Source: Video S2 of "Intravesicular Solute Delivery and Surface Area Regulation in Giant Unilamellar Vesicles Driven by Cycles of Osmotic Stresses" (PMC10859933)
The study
The authors make cell-sized synthetic lipid vesicles, with no proteins and no living cells, change the sugar concentration of the bath around them, and film what the membrane does.

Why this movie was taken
It is the time-resolved record of the first step, hypertonic stress, on single-component vesicles. The membrane is 99 mol % POPC with 1 mol % of the fluorescent lipid Rho-DOPE (red, marks the membrane). Vesicles are filled with 100 mM sucrose and exposed to 140 mM glucose outside (about 0.1 MPa); the sugars are not labelled. Spinning disc confocal fluorescence, 60× objective, single panel, vesicles settled on glass. The printed clock runs from 00:00 to 04:42, apparently min:s. The bar has no printed length; the matching figure gives 10 µm. Whether 00:00 is the exact moment of glucose addition, and whether the same vesicle is central throughout, is not stated.

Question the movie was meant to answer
How do the shape and membrane of a vesicle behave over time under hypertonic stress, and where in the vesicle do any changes appear?

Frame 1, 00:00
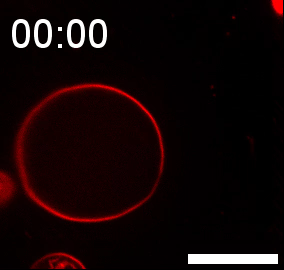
This giant vesicle is a water-filled sac bounded by a fluid POPC bilayer, with no proteins, cytoskeleton or pumps, so any response must come from lipid mechanics and osmosis. Water crosses POPC readily, while sucrose and glucose barely cross within minutes. With 100 mM sucrose inside and 140 mM glucose outside, water should leave until the lumen is concentrated to match, a volume loss of about 29% if the sugars stay put. Bilayer area is nearly fixed, so a sphere of that smaller volume would need only about 80% of the membrane. The experiment asks where the surplus goes: into undulations, a flattened shape, or buds and tubes directed inward or outward.

At this moment the central vesicle, about 15–16 µm across, still stores its membrane in one continuous Rho-DOPE-labelled contour, with no membrane structures resolved in its lumen at this focal plane. It is not quite spherical: the contour is slightly flattened on its lower flank, and one side looks broad and diffuse. This hints at low tension and some spare area already, though a tilted wall or motion during exposure could also blur it. A smaller neighbour already contains folded internal membrane, which may predate the stress, since 00:00 may not mark glucose addition.

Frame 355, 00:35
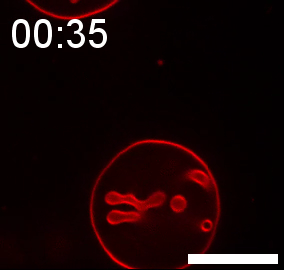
The vesicle is losing water and moving the freed membrane into its lumen as buds and tubes, and it does so from the first second. One compact spot lies in the lumen half a second into the record, three or four touching beads by 00:01, and a cluster of about eight beads 1–2 µm wide by 00:09–00:12. Focus moves during these seconds, so the first beads may already have been present at another depth. The equatorial width falls from about 15.5 to 14 µm by 12 s, then changes little. A fall of about 10% is close to what osmotic balance predicts, but the focal plane passes near a pole at 00:06–00:07, so the exact rate of shrinkage cannot be read.

By 17–23 s, beads are joined by necks into longer segments, and by 35 s smoother, dumbbell-shaped tubes lie beside round and ring-shaped profiles, probably tubes cut crosswise. Beads probably merge as their necks widen, but tubes rotating through the optical section could exaggerate this. One segment reaches the rim at 17 s, suggesting continuity with the outer bilayer; such tubes would hold glucose bath.

No outward buds are resolved. With no proteins present, the inward bias probably reflects a slight inward-bending preference, perhaps from the sugar asymmetry. The rim's gently angular, changing outline suggests low tension.

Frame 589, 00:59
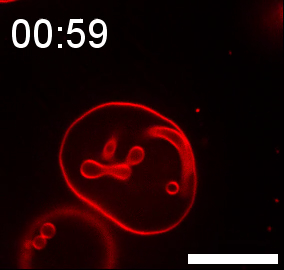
The vesicle has probably finished most of its water loss and is now rearranging the membrane it has already taken in. Its section stays near 14–15 µm across, apart from a smaller, blurred slice at 45 s that fits a focal shift.

The lumen now holds smooth tubes about 1–2 µm wide. At 00:42 a straight tube about 5.5 µm long ends at the rim beside a longer curved one. The curved tube later lies along the inner face of the rim, and its visible length reaches roughly 8 µm at 59 s, through growth or by tilting into the section. Between 47 and 55 s three arms meet with smoothly continuous walls, so this is probably a true branch rather than overlap. Bulbs and narrower waists persist, so any bead merging is incomplete. For thinner tubes in other GUVs, bending energy is predicted to favour necklaces when tubes are short and cylinders once they exceed about three vesicle radii [PMC6465328], roughly 20 µm here.

From about 53 s the vesicle flattens on the side where a neighbour, at first only a blur, comes close, without bursting. A sphere of fixed volume would need extra area to do this, so tension is low and the tubes may supply lipid. The neighbour holds two touching round buds of its own, again directed inward.

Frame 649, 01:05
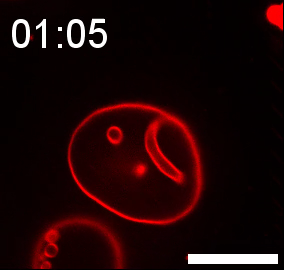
The vesicle is probably holding its internal membrane as a steady, branched tube network, and this interval shows its depth more than any new remodelling. The focal plane seems to sweep through it: the neighbour's section widens and then narrows, and at 01:03 the tube profiles of 00:59 return almost unchanged.

At 01:00 the oval, dumbbell and bulb join in one branched structure, so several apparently separate compartments are arms of the same network. Other levels show long, curved tubes with rounded ends, and at 01:05 a smooth tube about 1.3 µm wide and 7 µm long reaches the outer bilayer. This strengthens the case for continuity, although an open mouth is not resolved.

The neighbour contains a cluster of at least four round buds, so beads persist there while the central vesicle has mostly tubes. As a correction, some earlier apparent lengthening and merging of tubes may reflect changing focal depth.

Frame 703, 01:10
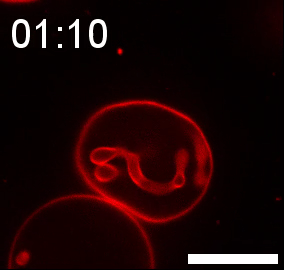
The vesicle appears to be keeping its stored membrane in long, connected tubes, and most of the change over these 5 s comes from the focal plane cutting the same network at different depths. Two dumbbells at 01:06–01:07 give way to a branched body at 01:08. By 01:09 a U-shaped tube about 10 µm long and just over 1 µm wide lies in section, running from near that body to the position of an earlier ring. That ring was therefore probably a tube arm cut crosswise, not a free bud. Narrow necks and bulbous ends persist, so the tubes have not become uniform cylinders.

As a correction, the tube that seemed to join the outer bilayer at 01:05 may only lie against it, since its wall and the rim are separately visible at 01:07 and a rounded end appears beside the rim at 01:08.

Where the two vesicles touch, the central one flattens while the neighbour stays rounder, so the central membrane is probably under lower tension. Neither fuses nor bursts.

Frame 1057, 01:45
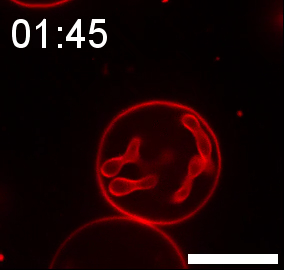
The vesicle keeps its surplus membrane stored inward, and the network looks close to a long-lived state rather than one still maturing. At 01:22 several arms, including the curved tube, converge on one junction. By 01:34 the same region appears as separate rings and rods, and at 01:45 as dumbbells, so most of this change is probably arms tilting through the optical section, not fission. Bulbs and narrow waists persist at 01:45, which weakens the earlier idea of steady conversion from beads to smooth cylinders. Thermal motion and low tension probably let these fluid tubes swing and change shape.

The tube along the rim touches it at one end at 01:16, but later shows a rounded end and a wall separate from the rim, so its connection to the outside remains unresolved.

The outer membrane rounds up, from about 15 × 13 µm to a nearly circular 13.7 µm, and its flattened contact shortens. Tension may have risen slightly, though the neighbour's movement and focal shifts could contribute. No tubes visibly return to the surface, which argues against substantial reswelling.

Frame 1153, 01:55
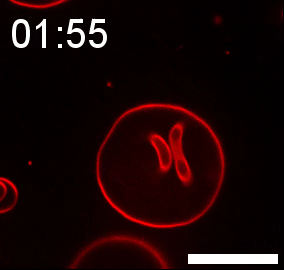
The vesicle keeps its stored membrane as the same branched network of tubes, and these 10 s mostly show different depths of it. Arms that look separate at 01:45 meet at a three-way junction at 01:49, then appear separate again at nearly the same positions at 01:52, so fission and refusion are not needed to explain the change. Likewise, two rings at 01:53 line up with the ends of the 7 µm dumbbell at 01:55, so they are probably two legs of one arched tube. Its waist shows that the tubes are still not uniform cylinders.

The rim is sharp and about 14 µm across at 01:55, so this section is probably near the equator, with no detectable further shrinkage. The outer bilayer has a flattened shoulder away from its neighbour, which suggests spare area and low tension without contact. This weakens my suggestion that rounding at 01:45 meant rising tension. The gap from the neighbour may only reflect the changed depth.

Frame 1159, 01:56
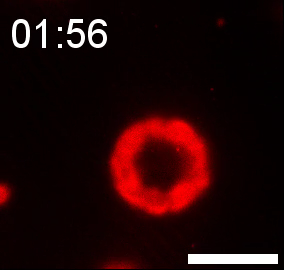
The vesicle probably stores surplus membrane in a broad inward dimple near one pole as well as in its tubes. Its outline falls from about 14 to 11 µm in roughly a second, too fast for renewed water loss; neighbouring vesicles shrink to smaller, filled caps, so the focal plane has moved toward a pole.

There the central vesicle first shows an outer wall and a separate inner ring about 6 µm wide. The two then merge into a thick annulus with a dark centre. A convex or flat pole should eventually fill with Rho-DOPE signal, whereas a pole folded inward would give this sequence, with the annulus marking the turning membrane and bath in the centre. A tube coiled near the pole, or a still-unreached cap, could partly mimic it.

The scalloped edge suggests slack membrane. As a correction, treating the vesicle as a sphere when estimating volume from diameter may overstate its volume. Whether the tubes open into this dimple is not resolved.

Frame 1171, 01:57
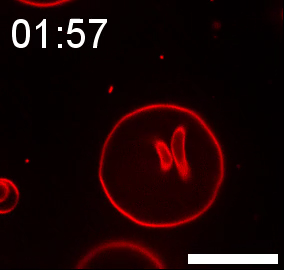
The vesicle still holds its inward tube network, and the change from annulus to equatorial contour comes from refocusing rather than reswelling. The outer section returns to about 13.7 µm within roughly a second, close to its size at 01:45 and 01:55, while neighbouring vesicles also regain sharp rims. This argues for no detectable net water movement. Two tubes about 1.5 µm wide, roughly 3.5 and 6 µm long, lie in section with dark cores. They may be arms of the same network, since their fuzzy ends suggest they leave the section.

Near the pole, the annulus keeps its dark centre while its scalloped edge reshapes in under a second, consistent with thermal undulations of slack membrane. The equator contains no dimple wall, so any polar dimple must be shallow. As a correction, the annulus alone is weak evidence for one: sloping walls around ordinary lumen could look similar, leaving the earlier inner ring as the better clue.

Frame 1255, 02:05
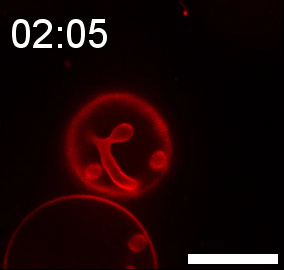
The vesicle keeps its surplus membrane in a branched inward network whose shape holds over seconds. A three-way junction seen at 01:58, with a bulb about 2 µm wide, a curved tube roughly 6 µm long and a third arm leaving the section, returns almost unchanged at 02:05. The different rods and rings in between are therefore mainly other depths of the network. Its smoothly continuous walls strengthen the case for a true branch.

Along one side, two beads show a pinched neck at 02:01, a broader waist at 02:02 and a narrow one again at 02:04. Either the neck fluctuates or it tilts through the section, but lasting coalescence is not seen.

The equatorial outline stays near 14 µm and gently angular, and the vesicle touches its neighbour without fusing, so osmotic balance and low tension probably persist.

The sections showing the junction have an outline of only 11–12 µm, while the larger neighbour is close to its full width of about 16.5 µm. If both vesicles rest on the glass, these sections lie in the upper half. They therefore say nothing about the dimple suspected at 01:56, where the neighbours had shrunk to small caps near the glass.

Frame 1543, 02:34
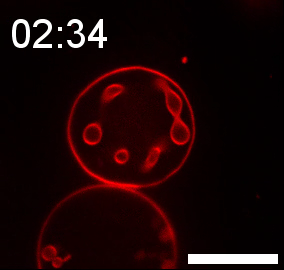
The vesicle keeps its surplus membrane as a branched inward network, and its tubes begin to pinch rather than mature into uniform cylinders. In a cap section about 11–12 µm across, one arm of the three-way junction is a smooth curved tube through 02:13. From 02:14 it has a clear waist, which varies in width but remains visible to 02:21. The plane moves slightly nearer the pole at 02:14, so tilt explains part of this change, but seven seconds at nearly constant depth make a passing flicker unlikely.

Nearer the equator, rings, a rod and a beaded chain hold their places beneath the rim from 02:24 to 02:34, leaving the centre of this section open. Faint links suggest that several are cuts through joined arms. The chain's neck narrows between 02:24 and 02:29 and stays narrow at 02:34. Both places therefore suggest an early stage of pearling, in which a tube divides into beads joined by necks, and one-way coalescence looks unlikely.

The outer bilayer stays about 14 µm across, consistent with osmotic balance. Shrinkage from 15.7 µm would free about 160 µm², enough for roughly 33 µm of 1.5 µm-wide tube, which such a network could plausibly hold.

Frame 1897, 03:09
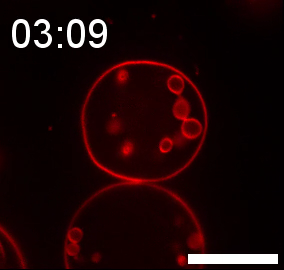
The vesicle still holds its surplus membrane inside, and its tubes are turning into strings of pearls in at least two places. At 02:34 the arm beneath the rim has two lemon-shaped beads and a tapering end. By 03:03 its beads are rounder and joined by pinched necks, and by 03:09 a third bead, seen as a ring about 2 µm wide, lies where the taper was. Part of this is the arm tilting into the section, since the third bead sharpens gradually. In the cap section, the arm that was a smooth curved tube at 02:05 is a dumbbell with a narrow waist and an end bead at 02:49. Both vesicles have nearly the same widths in these two sections, about 11 and 17 µm, so depth alone does not explain the change.

In theory, cylinders, undulating tubes and bead strings can share one mean curvature, and all bend cheaply when it matches the membrane's preferred curvature [PMC10339789]. A fluid tube could therefore pearl with little energy cost.

On the opposite side, a ring becomes a filled spot after 02:52, probably a bead cut near its cap rather than lost.

The outer bilayer stays about 14 µm across, so osmotic balance probably holds, and the neighbour keeps its paired beads. As a correction, the network is not only peripheral: at 02:46 another depth shows a beaded arm crossing the middle of the lumen.

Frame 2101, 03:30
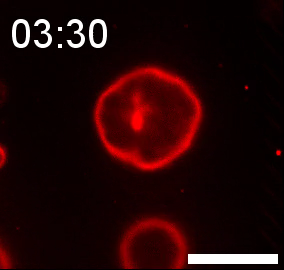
The vesicle still holds its surplus membrane inside, now mostly as pearl chains rather than smooth tubes. Three beads joined by pinched necks persist beneath the rim through 03:16. At the depth where one arm was smooth at 02:05 and dumbbell-shaped at 02:49, there is now a chain of beads with tight necks at 03:22 and 03:26, and the former junction has become beads meeting at narrow points. Both vesicles have nearly the same widths in these sections, so pearling of this arm is probably real rather than an effect of depth. It took about a minute. Tubes 1.3–1.5 µm wide can become beads about 2 µm wide, as seen here, at nearly constant area and enclosed volume, so little water or lipid need move. An inward-bending preference or slight tension could drive this. The arms seen, at most about 10 µm long, are also shorter than the length at which cylinders are predicted to replace necklaces in other GUVs [PMC6465328].

By 03:30 the section is probably near the glass, since the neighbour narrows from about 17 to 7 µm. The smaller central vesicle remains about 11 µm wide with a scalloped edge, suggesting a slack membrane flattened by its dense sucrose lumen. The bright internal spot is probably a bead or steep tube. No inner ring or dark centre accompanies it, so the dimple suspected at 01:56 is not seen here, although this section may lie slightly above it.

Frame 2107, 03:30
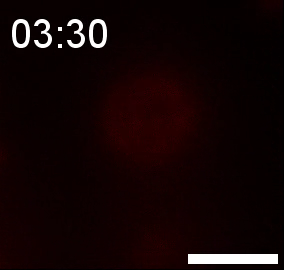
The vesicle has probably not changed: the optical section has slipped past its membrane, leaving only out-of-focus Rho-DOPE light. Within the same clock second, the sharp rim and bright internal structure give way to a very faint, edgeless haze about 11 µm wide, and the neighbouring vesicles fade too. Rupture of one vesicle would not dim its neighbours together, and bleaching would dim the rim rather than erase its outline. A drop in illumination may contribute, but would not by itself blur the contour.

The simultaneous loss fits a plane moving past the shared base of vesicles settled on glass, since vesicles of different size should disappear at different heights above it. The central haze is broader than the neighbour's, which is compatible with a flattened base, but blur makes this weak evidence. As a correction, the 03:30 suggestion of gravitational flattening remains unproven, because the direction of focus is not shown. This moment says nothing new about the tubes or water balance.

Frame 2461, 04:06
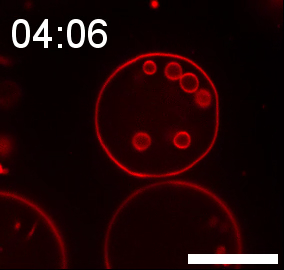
The vesicle is intact and now stores its surplus membrane mainly as pearl chains, with round beads about 1.5–2.3 µm wide at most depths sampled here. At 03:54 a three-bead chain with narrow necks lies beside a joined pair. In the upper cap at 03:50 and 03:58, one chain instead tapers into spindle-shaped segments about 1 µm wide that run toward the outer bilayer, so the pearling is not uniform. No long smooth tube like those before 02:14 appears, which strengthens the case for lasting pearling. Inward-bending preference probably keeps the necks tight, but optical resolution cannot show whether they remain open.

About 13 beads 2 µm wide would hold the roughly 160 µm² freed by shrinkage. At 03:54 six beads are sharp and several more are blurred, so beads alone could plausibly hold most of it. A neighbouring vesicle still shows a thin, gently curved tube at 03:48, so vesicles in the same bath need not share one shape.

The outer bilayer stays near 13.7 µm and undulates at 03:54, consistent with osmotic balance and low tension. The vesicle's return confirms that the 03:30 fading was not rupture.

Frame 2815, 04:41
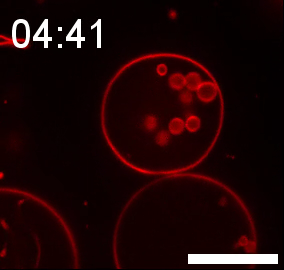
The vesicle keeps its surplus membrane inside as pearl chains to the end of the record, and the chains are graded rather than uniform. Near one pole, a chain runs from lemon-shaped beads about 1 µm wide beneath the outer bilayer toward rounder beads about 2 µm wide. It keeps almost the same arrangement from 04:18 to 04:29, so the beads are neither rapidly coalescing nor retracting. The mixed sizes suggest that the chains have not relaxed to one preferred curvature, perhaps because narrow necks slow exchange of trapped fluid.

Focus direction can be inferred if both vesicles rest on glass: the larger neighbour is widest when the central one shows a small cap, placing the graded chain in the upper half. At 04:23 the neighbour has narrowed and a straight chain of four beads, each about 1.7 µm wide, lies in the lower half, so pearls occupy both halves. At 04:24 the base itself appears as a filled disc about 9 µm wide with no dark centre. The dimple suspected there at 01:56 has therefore probably flattened out.

The outer bilayer stays about 13.5 µm across near its equator, so osmotic balance probably holds. At 04:41 a bead abuts the rim, but no open mouth is resolved. A neighbouring vesicle still holds a thin curved tube, so pearling is not universal in this bath.

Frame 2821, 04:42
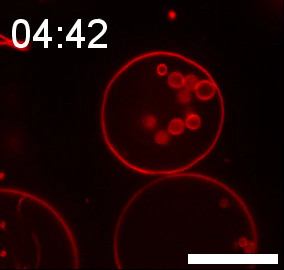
The vesicle ends the record in a long-lived stressed state: its outer bilayer remains slack while its surplus membrane stays inside as beads. Over this last second the same nine bead profiles, about 1.2–2.3 µm wide, persist with shifts of only about 0.2 µm, and none merges, detaches or returns to the surface. Together they hold roughly 85 µm², about half of the area freed by shrinkage, so beads at other depths could plausibly hold the rest.

The outer bilayer flattens beside the bead cluster and bulges slightly at an adjoining shoulder, while its width stays near 13.5 µm. This fits a thermal undulation at low tension rather than water movement. The largest bead moves inward with the flattened rim, which suggests attachment or simple contact, but no open neck is resolved.

In a neighbour, a short thin tube keeps one end at the outer bilayer near the persisting curved tube while the rest of it sways. It has held this place for several seconds, supporting an inward, surface-connected origin there without proving an open mouth.

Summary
A protein-free POPC vesicle answers osmotic stress passively: water leaves, sugars largely stay, and bilayer area hardly changes, so shrinkage creates surplus membrane. The central vesicle begins at 00:00 as a single contour, about 15.5 µm across. Inward beads appear within the first second and number about eight by 00:09–00:12. By then the width is about 14 µm, close to the predicted 29% volume loss. From 00:35 to about 02:13, smooth tubes 1–2 µm wide dominate, joined in a branched network (00:47, 01:49, 02:05). The tubes then pearl: one arm, compared at nearly the same depth, is smooth at 02:05, dumbbell-shaped at 02:49 and a bead chain by 03:22. At 04:42 nine bead profiles remain. A neighbour squeezes the outer bilayer to about 16 by 13 µm at 01:03. It later rounds up to 13.5–14 µm and keeps undulating, so water balance is probably reached early and tension stays low. A slight inward-bending preference probably keeps the surplus inside. Much other apparent remodelling, including the fading at 03:30, came from shifting focus. The vesicle can be followed without a break, apart from stage shifts, so its membrane changed form long after most shrinkage had stopped.

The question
The movie answers the question for much of the shape change. It shows where the change appears: surplus membrane goes into the lumen as buds, tubes and beads, in both the upper and lower halves, with no outward structure resolved, while the outer bilayer stays intact, smaller and slack. The order is also visible: early beads, then mainly tubes (00:35–02:13), then mainly pearls (by 03:22). The glass-facing base may briefly have dimpled inward at 01:55–01:56, but it is a filled disc at 04:24. A companion stack of a vesicle under the same stress shows many round buds crowded toward one pole, which supports spheres as a common end state. The movie does not settle whether the necks open to the bath, what sets the inward direction, or the exact delay after glucose addition. Companion text from the same study describes cleaved, free-floating buds that carry bath glucose; cleavage is not resolved here. No isotonic control is shown in this movie.

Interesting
First, tubes pearl a minute or more after most shrinkage has ended. I am fairly sure of this for one arm and moderately sure for the rest, but unsure of the cause. Theory for other GUVs predicts necklaces below about three vesicle radii in length and cylinders above it [PMC6465328]. The arms seen here are shorter, so the smooth tubes may be a passing stage before relaxation to the favoured beads; slight tension is another possibility. Fast three-dimensional stacks of one tethered vesicle, with tension set by micropipette and different sugar pairs, would test this.

Second, smooth three-way junctions persist without proteins for over a minute (01:49; 01:58–02:20), then give way to beads meeting at narrow points. In theory, smooth junctions bend cheaply when their curvature suits the membrane, and enough tension keeps their necks from closing [PMC10339789]. Low tension could therefore have let these necks narrow. I am fairly sure the walls join, less sure the lumens do. A soluble dye in the bath, followed by bleaching one arm, would show whether they connect.

Third, vesicles in one bath differ: at 04:42 one neighbour holds thin tubes, while the central vesicle has large beads. Size, initial slack or lamellarity may choose the form. The difference is clear, its cause a guess. Imaging many vesicles before and after stress, with lamellarity measured from membrane brightness, would separate these factors.

